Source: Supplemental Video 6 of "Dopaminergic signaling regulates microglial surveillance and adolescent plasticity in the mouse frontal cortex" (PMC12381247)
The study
The authors film microglia through a chronic cranial window over frontal cortex area M2 in awake, head-fixed mice by two-photon microscopy, and test whether dopamine signalling affects them. Dopamine axons from the ventral tegmental area carry the light-activated channel ChR2 with tdTomato (Th-Cre mice, viral injection).

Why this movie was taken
It is the saline control for experiments in which a dopamine receptor drug is injected before stimulation. The adolescent mouse received saline i.p. about 15 min before stimulation. Blue light (473 nm) is given over the window as one train per min for 10 min (10 pulses of 3 ms at 50 Hz), with images taken between trains. Microglia express GFP (Cx3cr1-GFP), shown in white on black; the axons are not shown. Single panel; each frame is a 10 µm maximum-intensity projection, 1 min apart, 0 to 10 min. Printed labels read "0min Sal" in the first frame and "10min Stim+Sal" in the last. Scale bar 20 µm.

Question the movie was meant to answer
Do microglial processes and the area they cover change during dopamine axon stimulation in a saline-treated mouse, and if so, how?

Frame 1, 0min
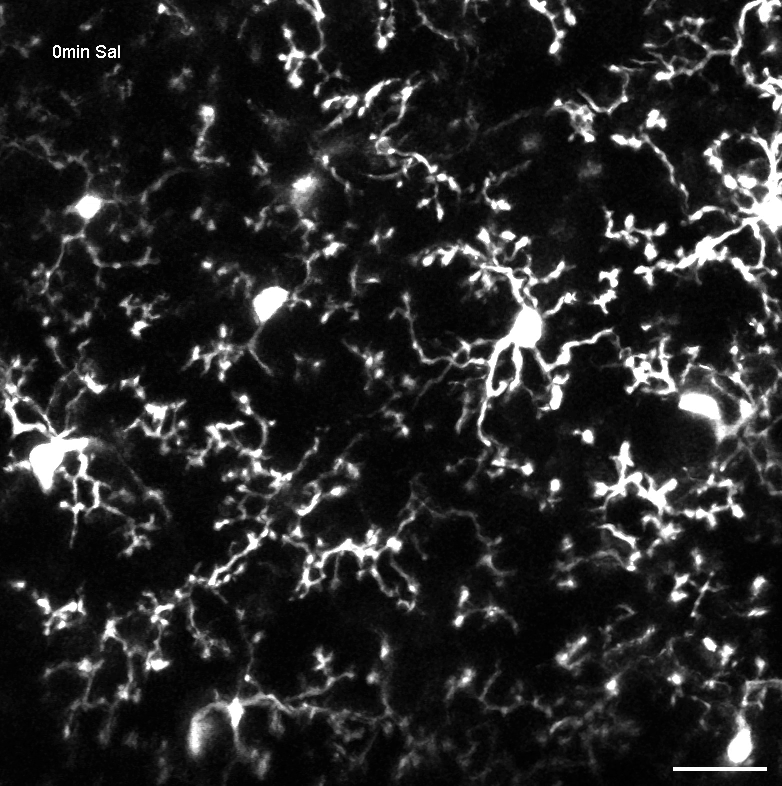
The microglia of frontal cortex are in their surveying state, each holding a territory with a small soma and finely branched processes. GFP from the Cx3cr1 locus fills their cytoplasm, so it reports cell shape rather than signalling. The cell in the close-up shows this state well: several primary processes leave a compact body and split into short twigs, many with bulbous tips, and one descending process carries a hooked side branch. No processes converge on a common point and no soma is swollen or amoeboid, so there is no sign here of a response to injury from the window. Many apparently isolated twigs probably belong to cells whose bodies lie outside the 10 µm slab. The dark gaps hold unlabelled neurons, neuropil and vessels, and probably also some space that processes could enter.

In other work, somata stay put while processes extend and retract over minutes. This surveillance depends on the potassium channel THIK-1, whereas P2Y12 is needed for outgrowth toward damage (PMC5783715). In awake mice, noradrenaline acting on β2 receptors restrains surveillance (PMC10925421). The experiment asks whether firing the ChR2-bearing dopamine axons adds another cue, directly through microglial dopamine receptors or through neurons or other glia. Saline leaves those receptors unblocked, so any response should be preserved. This frame is the baseline for arbor reach; motility cannot be judged from it.

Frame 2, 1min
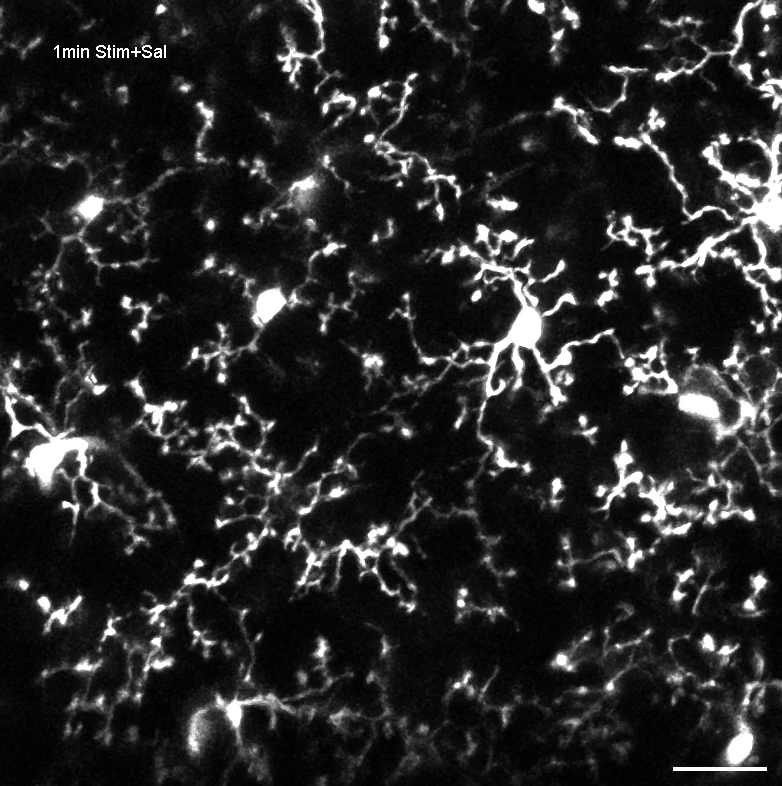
One train of stimulation in, the microglia are remodelling their fine tips while keeping their overall framework, which is what ordinary surveillance looks like at this timescale. The central cell keeps its soma and every primary branch in place, but its terminal twigs have changed shape: the blunt end of one process beneath the soma has reorganised, with a small ring-like profile now beside it, and a nearby isolated bulb has become a small forked twig. Turnover at the tips with stable trunks fits local actin assembly and disassembly at the ends. The ring could be a curled tip or a cup around something unlabelled; one frame cannot say which.

Across the field about a fifth of the process area is new and about a fifth is lost, with no shared direction. Brightness is matched so closely between the two frames that total bright area could hardly change, so balance in area alone does not exclude a small response; where the processes lie is more informative. The thin process trailing below this cell is easier to follow now, but a slight shift in depth could explain that as well as growth. Without a pre-stimulation series, this turnover cannot be credited to dopamine.

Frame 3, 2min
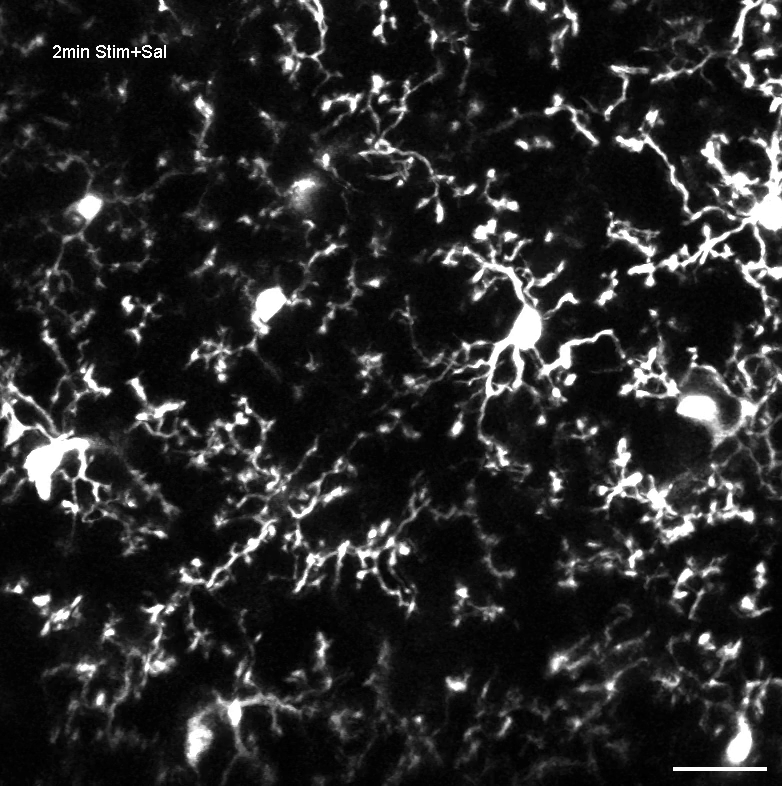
The central microglion now seems to change one of its main branches as well as its tips. The process that ran down and outward from its soma to a blunt end has thinned, leaving separate bulbs where its distal part had been, while the neighbouring side branch and soma hold firm. Retraction through local actin disassembly would fit, but so would the shaft leaving the 10 µm slab. The ring-like profile has faded to a partial loop with a bright bulb on its rim, so a curled tip and a cup both remain possible.

Below the soma, the hooked side branch seems to join the process beside it, a contact or an overlap in projection. The long process on the side away from the neighbour has become faint, with its small side twig near the tip. The thin trailing process is broken and faint too, so its earlier clarity was probably a matter of depth. Cell bodies and hazy rims elsewhere also appear sharper or brighter, and some twigs look doubled, consistent with slight brain movement in an awake mouse. Most arbors keep their layout, with no shared direction of growth. Two trains have produced no clear gain or loss of reach, though a small response could hide beneath this depth change.

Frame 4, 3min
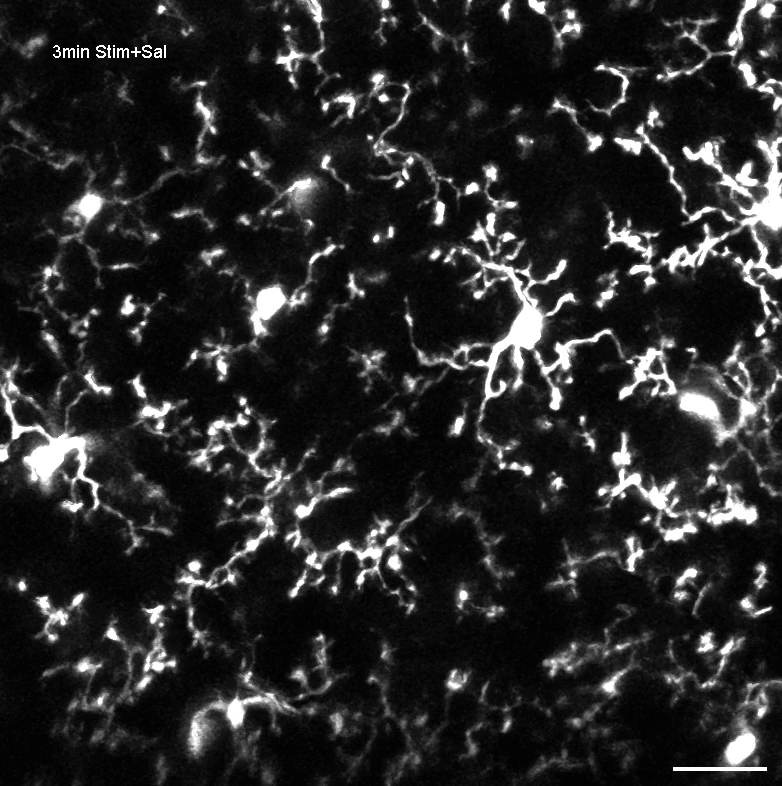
The central microglion again has the main branch that seemed to break up a minute ago, running unbroken from near the soma to a blunt end. My earlier description of this as remodelling was probably wrong: the shaft more likely left the slab or was blurred by brain movement than retracted and regrew in a minute. On the opposite side, a long upturned process that was only faint is now strong and continuous along its whole length, while the twigs around it look less doubled. Cell bodies and rims elsewhere have dimmed together, so a return in depth explains much of this too.

Below the soma, the hooked side branch is again separate from its neighbour, as it was at 0 and 1 min, so the loop a minute ago was probably an overlap in projection rather than a joined process. A better candidate for real change is the tip of the upturned process, which has lost the small side twig it carried at first although its shaft is as bright as before; local retraction would fit. Primary branches persist, and neighbouring arbors gain and lose twigs without a shared direction. Three trains in, no consistent gain in reach is evident.

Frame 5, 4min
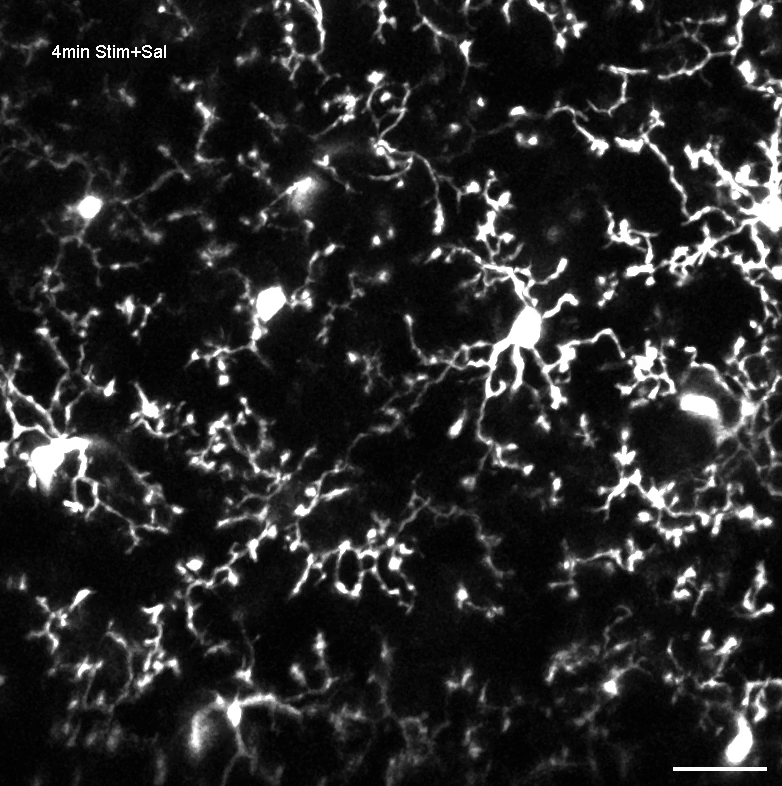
The central microglion now draws in one of its long processes while its soma and trunks stay fixed. The upturned process on the side away from its neighbour ends about 3.5 µm closer to its bend than a minute ago, in a compact bulb, with the shaft behind it still bright. Retraction by actin disassembly would fit, because the rest of the process has not left the slab, although the tip alone could have bent out of depth. It would be a fast step for a surveying tip. Other tips probe instead: the trailing process beneath the soma ends in a more distinct bulb, and fine twigs appear between the stouter branches.

Much of the apparent gain elsewhere is probably not growth. The long thin process arching from this cell toward the arbor by the crescent-shaped soma is brighter along its end, but it had this reach before. Clumped twigs resolve into separate bulbs, and connecting strands appear in several distant cells at once, which a steadier brain or slight depth shift explains better than new growth in one minute. Processes beside the dark rounded space near the crescent-shaped soma are also clearer, without evident convergence on it. A sustained gain in reach remains unproven.

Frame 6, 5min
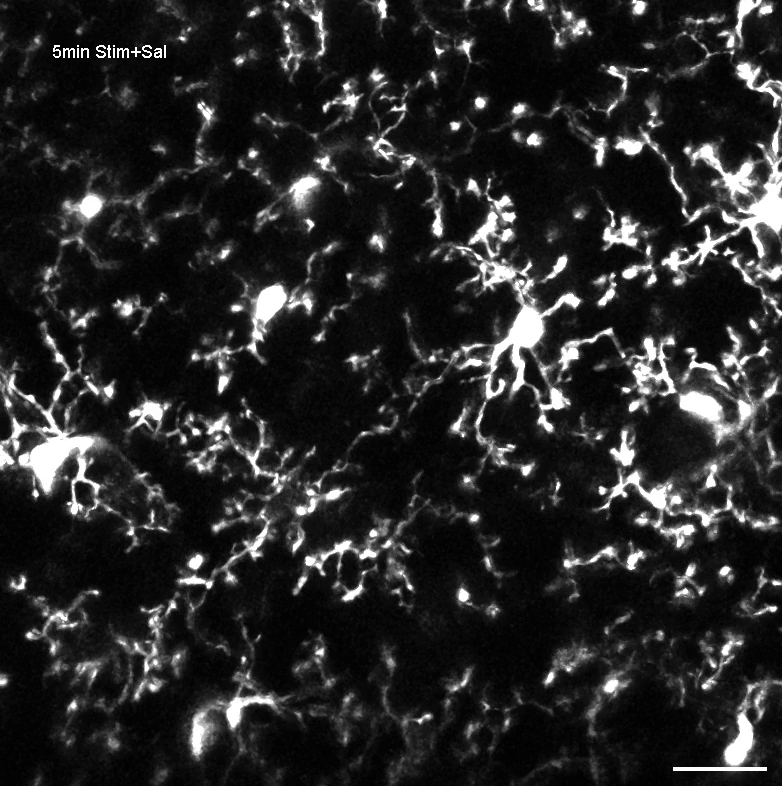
The microglia keep remodelling twigs on a stable scaffold at five trains. The central cell's stout process descending from its soma, which ended bluntly with only a faint thread beyond it, now continues into a clear side branch that reaches a formerly separate bulb. Extension or thickening of that thread by actin-driven growth would fit, but a thread was already visible here at 0 min, so a shaft rising into the slab is at least as likely. The adjacent primary branch has thinned along its shaft while its end persists, as expected if the two lie at different depths. The upturned process stays short, so its withdrawal a minute ago has held.

In the dark gap above this cell, two soft spots have become brighter, one much more than the other; they could be tips growing in or rising from below. Elsewhere, processes above the soma and at the top of the field look frayed or doubled, and several distant strands that became continuous last minute are faint or broken again. That reversal strengthens the case that much of the earlier gain came from brain movement or depth. Halfway through stimulation, the arbors show no clear, sustained increase in reach.

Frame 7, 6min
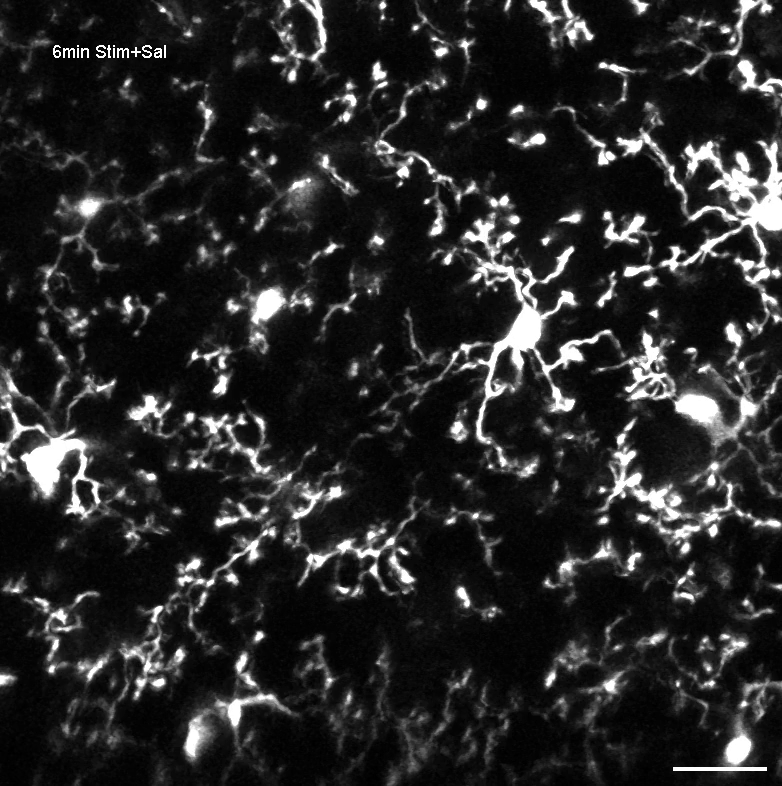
The central microglion's growing branch has not lasted. Its stout descending process is now a short stub, and the side branch that seemed to reach the bulb is gone, while the adjacent primary branch that had thinned is continuous to its bulbous end. Losing about 10 µm in a minute would be far too fast for surveying tips, which in other work usually move a few micrometres per minute at most, so last minute's gain was probably a change of depth. The hook looks like a small ring, but its outline and nearby shafts are doubled, as at 2 min, so this is probably movement rather than a curling tip.

Above the soma, a formerly isolated twig connects to its process again and several distant somata dim, which also fits a depth shift. Other changes could be real. Two elongated tips now stand out sharply in the dark gap above the cell. The isolated twigs between this cell and its upper neighbour have shrunk to about half the area they had at 0 min, and the loop beside the outer descending branch is gone. A strand from the arbor by the crescent-shaped soma toward the central cell, faint since the start, is brighter. Gains and losses are local, and a net gain remains unproven.

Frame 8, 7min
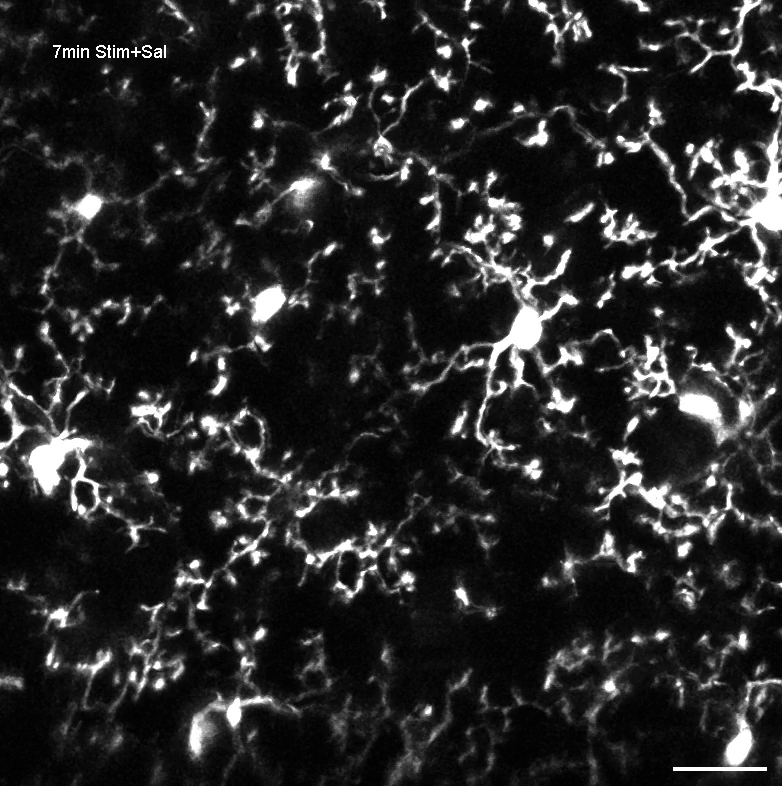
The microglia keep their scaffold through the seventh train, and the central cell shows how much apparent remodelling comes from depth. Its stout descending process is long again and ends in small side twigs, while the adjacent primary branch has dimmed along its shaft. This reverses the last minute and nearly restores the arrangement at five minutes, so the two branches probably lie at different depths and trade places in the slab. The hook beneath the soma is sharp again and looks as it did before, so it is a stable structure.

Likewise, a thin strand about 25 µm long runs from a process in the upper part of the field across space that was dark a minute ago. The same strand was visible, more faintly, at 0 to 2 min and again at 4 and 5 min, so it was there all along and brightens when it lies in the slab. Better candidates for actin-driven turnover are a bulb above the crescent-shaped soma that has become a forked tip on a shaft, and the two tips in the gap above the central cell, which keep their place for a second sharp minute. The upturned process remains short. Some gaps fill while others open, and a net gain in reach is still unproven.

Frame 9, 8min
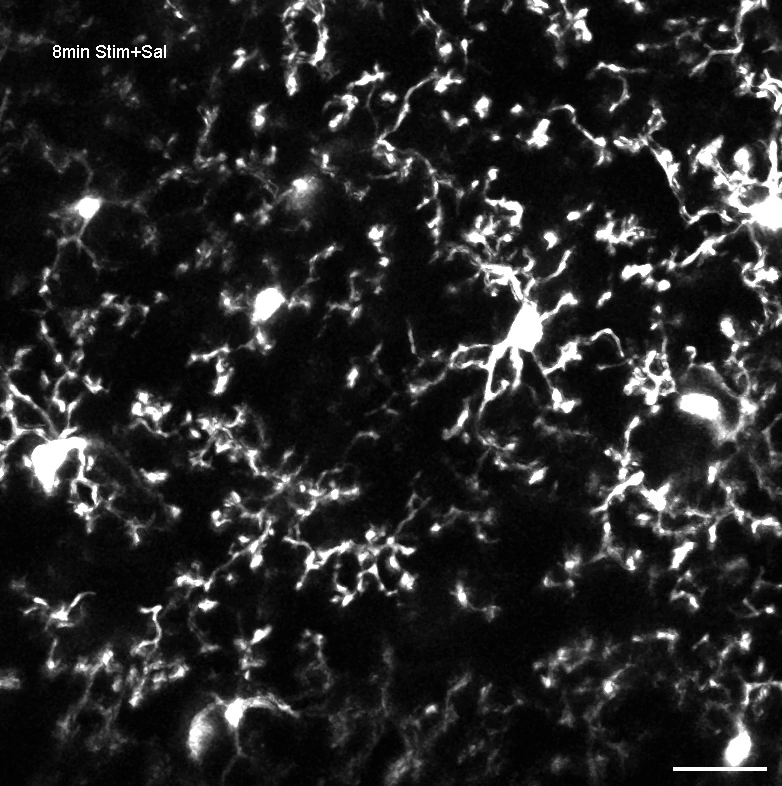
The microglia are still trading fine twigs around fixed somata and trunks at the eighth train, and the clearest lasting candidate is another step of withdrawal. The central cell's upturned side process, already short, now ends about 3 µm closer still to its bend, some 7 to 8 µm short of where it began. The isolated twigs between this cell and its upper neighbour have also shrunk again, to under a third of their starting area. Against this, the tips in the dark gap above the soma persist, so the arbors lose ground in one place and hold new ground in another.

The process arching toward the arbor by the crescent-shaped soma, faint a minute ago, is thick and continuous again to the downturned end it had earlier, so it has returned to view rather than extended. Above the soma, separate twigs look like one bent strand. The central cell's descending processes have faded distally, and the 25 µm strand is nearly lost, as expected of structures passing through the slab. The forked tip above the crescent-shaped soma is a bulb again, so my turnover reading of it is weaker. Doubled shafts near the large neighbouring soma suggest brain movement. No sustained increase in reach is evident.

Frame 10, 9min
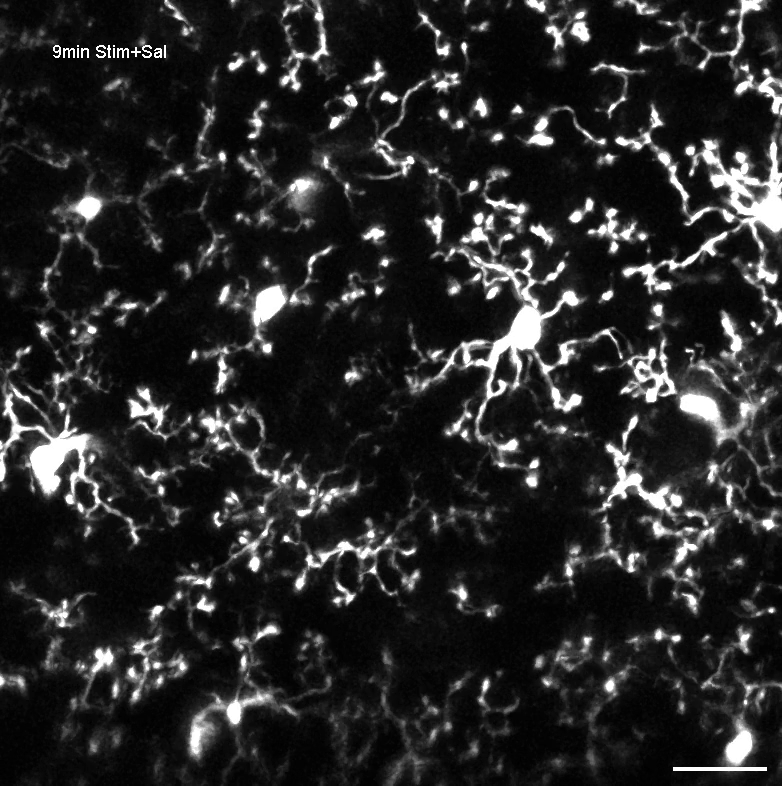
The microglia hold the same scaffold through the ninth train, and much of the change is shafts returning to clear view. Processes of the large upper neighbour that looked doubled are now single and beaded, and its branch toward the central cell joins a clump that had looked separate. Movement has not gone, though, because the central cell's arching process and one of its side branches now look doubled. Its long descending process is again continuous to its curved end and distal twigs, so its fading last minute was probably not retraction.

The bent strand above this soma has resolved into a thin, bulb-tipped twig, so its earlier thickness was probably blur. The arching process keeps the reach it has had since early in the movie, so it gives no evidence of extension; contact with the neighbouring arbor cannot be resolved. The process pointing toward the upper neighbour now reaches about 1.5 µm further, a plausible rate for a probing tip. The upturned process on the other side stays about 7 µm shorter than at the start. The tips in the gap above the soma persist, while the isolated twigs beside them have almost gone. The arbors shift where they reach, without a clear net gain.

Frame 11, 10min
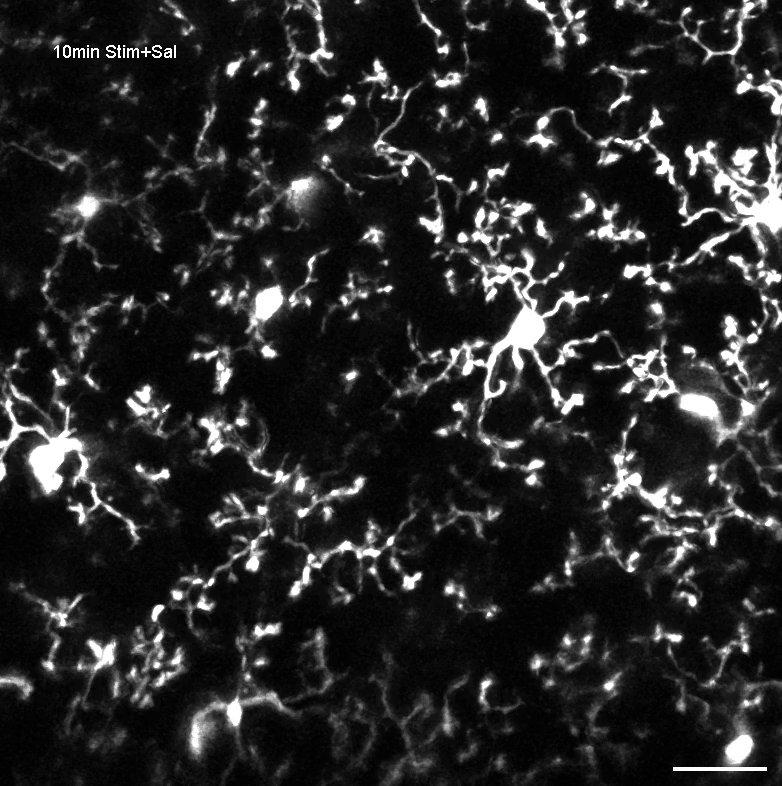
The microglia end the tenth train still surveying, with tips changing around fixed somata and trunks. In the central cell, the process toward the upper neighbour has changed its single bulb for a forked end with short side twigs and reaches about another micrometre forward, as expected if actin assembly splits a tip into new probes. Its end was also frayed at 0 min, so such splitting may recur. The isolated twigs it faces, prominent at first, are nearly gone. A process between the two lower branches is only a stub, probably because it has again left the slab. The hook beneath the soma and the arching process look much as they did early in the movie, so neither shows lasting growth.

The thin strand from the arbor by the crescent-shaped soma toward the central cell is at its brightest, which could be thickening or a better depth. Beyond that soma, formerly separate bulbs join a branched strand, but so much appearing in one minute suggests depth. Gains gather around the central cell's upper arbor. Elsewhere there are losses: the upturned side process remains about 7 µm short, and the large cell at the far edge of the field has fewer twigs below its soma. The arbors have redistributed without a clear net gain.

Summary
Microglia survey cortex by keeping soma and trunks in place while actin-driven twigs probe the tissue. At 0 min each cell held a fine arbor, with no swelling or convergence on a lesion. Through ten trains somata and most trunks stayed put, while each minute about a fifth to a quarter of the process area was lost and as much appeared elsewhere. This turnover did not slow, though brain movement inflates it. The central cell's two descending branches traded prominence at 5–8 min and a 25 µm strand came and went along one path, both probably through depth. The hook and the arching process hardly changed.

Some changes lasted. The central cell's upturned side process lost a side twig by 3 min and shortened in two steps, by about 3.5 µm at 4 min and 3 µm at 8 min, ending about 7 µm short. Isolated twigs between this cell and its upper neighbour shrank from about 31 to 5 µm². In the dark gap above the cell, tips sharpened from 6 min and stayed, and its neighbour-directed process advanced about 2.5 µm by 10 min. Somata kept their size in the slab, which argues against a steady depth drift.

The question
Partly. The processes change, but a net increase in covered area is not supported. Frames are matched in brightness, so total bright area is fixed and cannot answer. Measured by position, the field within 2 µm of a process fell by about 2% between the first and last three frames, and traced process length by about 6%. Reach rose by about 8% in the quarter holding the central cell's upper arbor and fell by about 4–7% in the other three, so the close-up favours the gains. The movie leans toward a slight net withdrawal with local redistribution. The authors' caption calls this movie reduced surveillance; a small loss is compatible with that but does not establish it. Regional swings of a few per cent also occur in their unstimulated and D1-blocker (SCH) movies. Nor can the movie show that dopamine is the cause, since it has no unstimulated series, visible axons or receptor block. Many cells need comparing with no-stimulation, light-only and drug groups.

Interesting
1. Microglia may redistribute their reach rather than expand: the central cell withdraws its upturned process while its upper arbor gets bushier. This could reflect a limited supply of membrane or actin. Confidence is moderate in the changes, low in the link. Volumetric tracking with motion correction would test it.

2. Stepwise withdrawal is what a rise in cAMP might cause. In other work, a β2 agonist quickly retracts microglial processes (PMC10925421). A Gs-coupled dopamine receptor could act similarly, but this is a guess. A cAMP sensor in microglia, with receptor deleted only there, would test it. Tips that persist in the gap may instead pause at synapses or dopamine boutons; imaging the tdTomato axons with them would tell.

3. A crescent-shaped soma keeps its curve beside a dark rounded space throughout, and another curved body lies at the edge of the field. These could be microglia against a neuron or vessel, or perivascular macrophages, which Cx3cr1-GFP also labels. The shape is clear but the identity is a guess. A vascular dye, a neuronal label, and P2RY12 and CD206 staining would distinguish them.

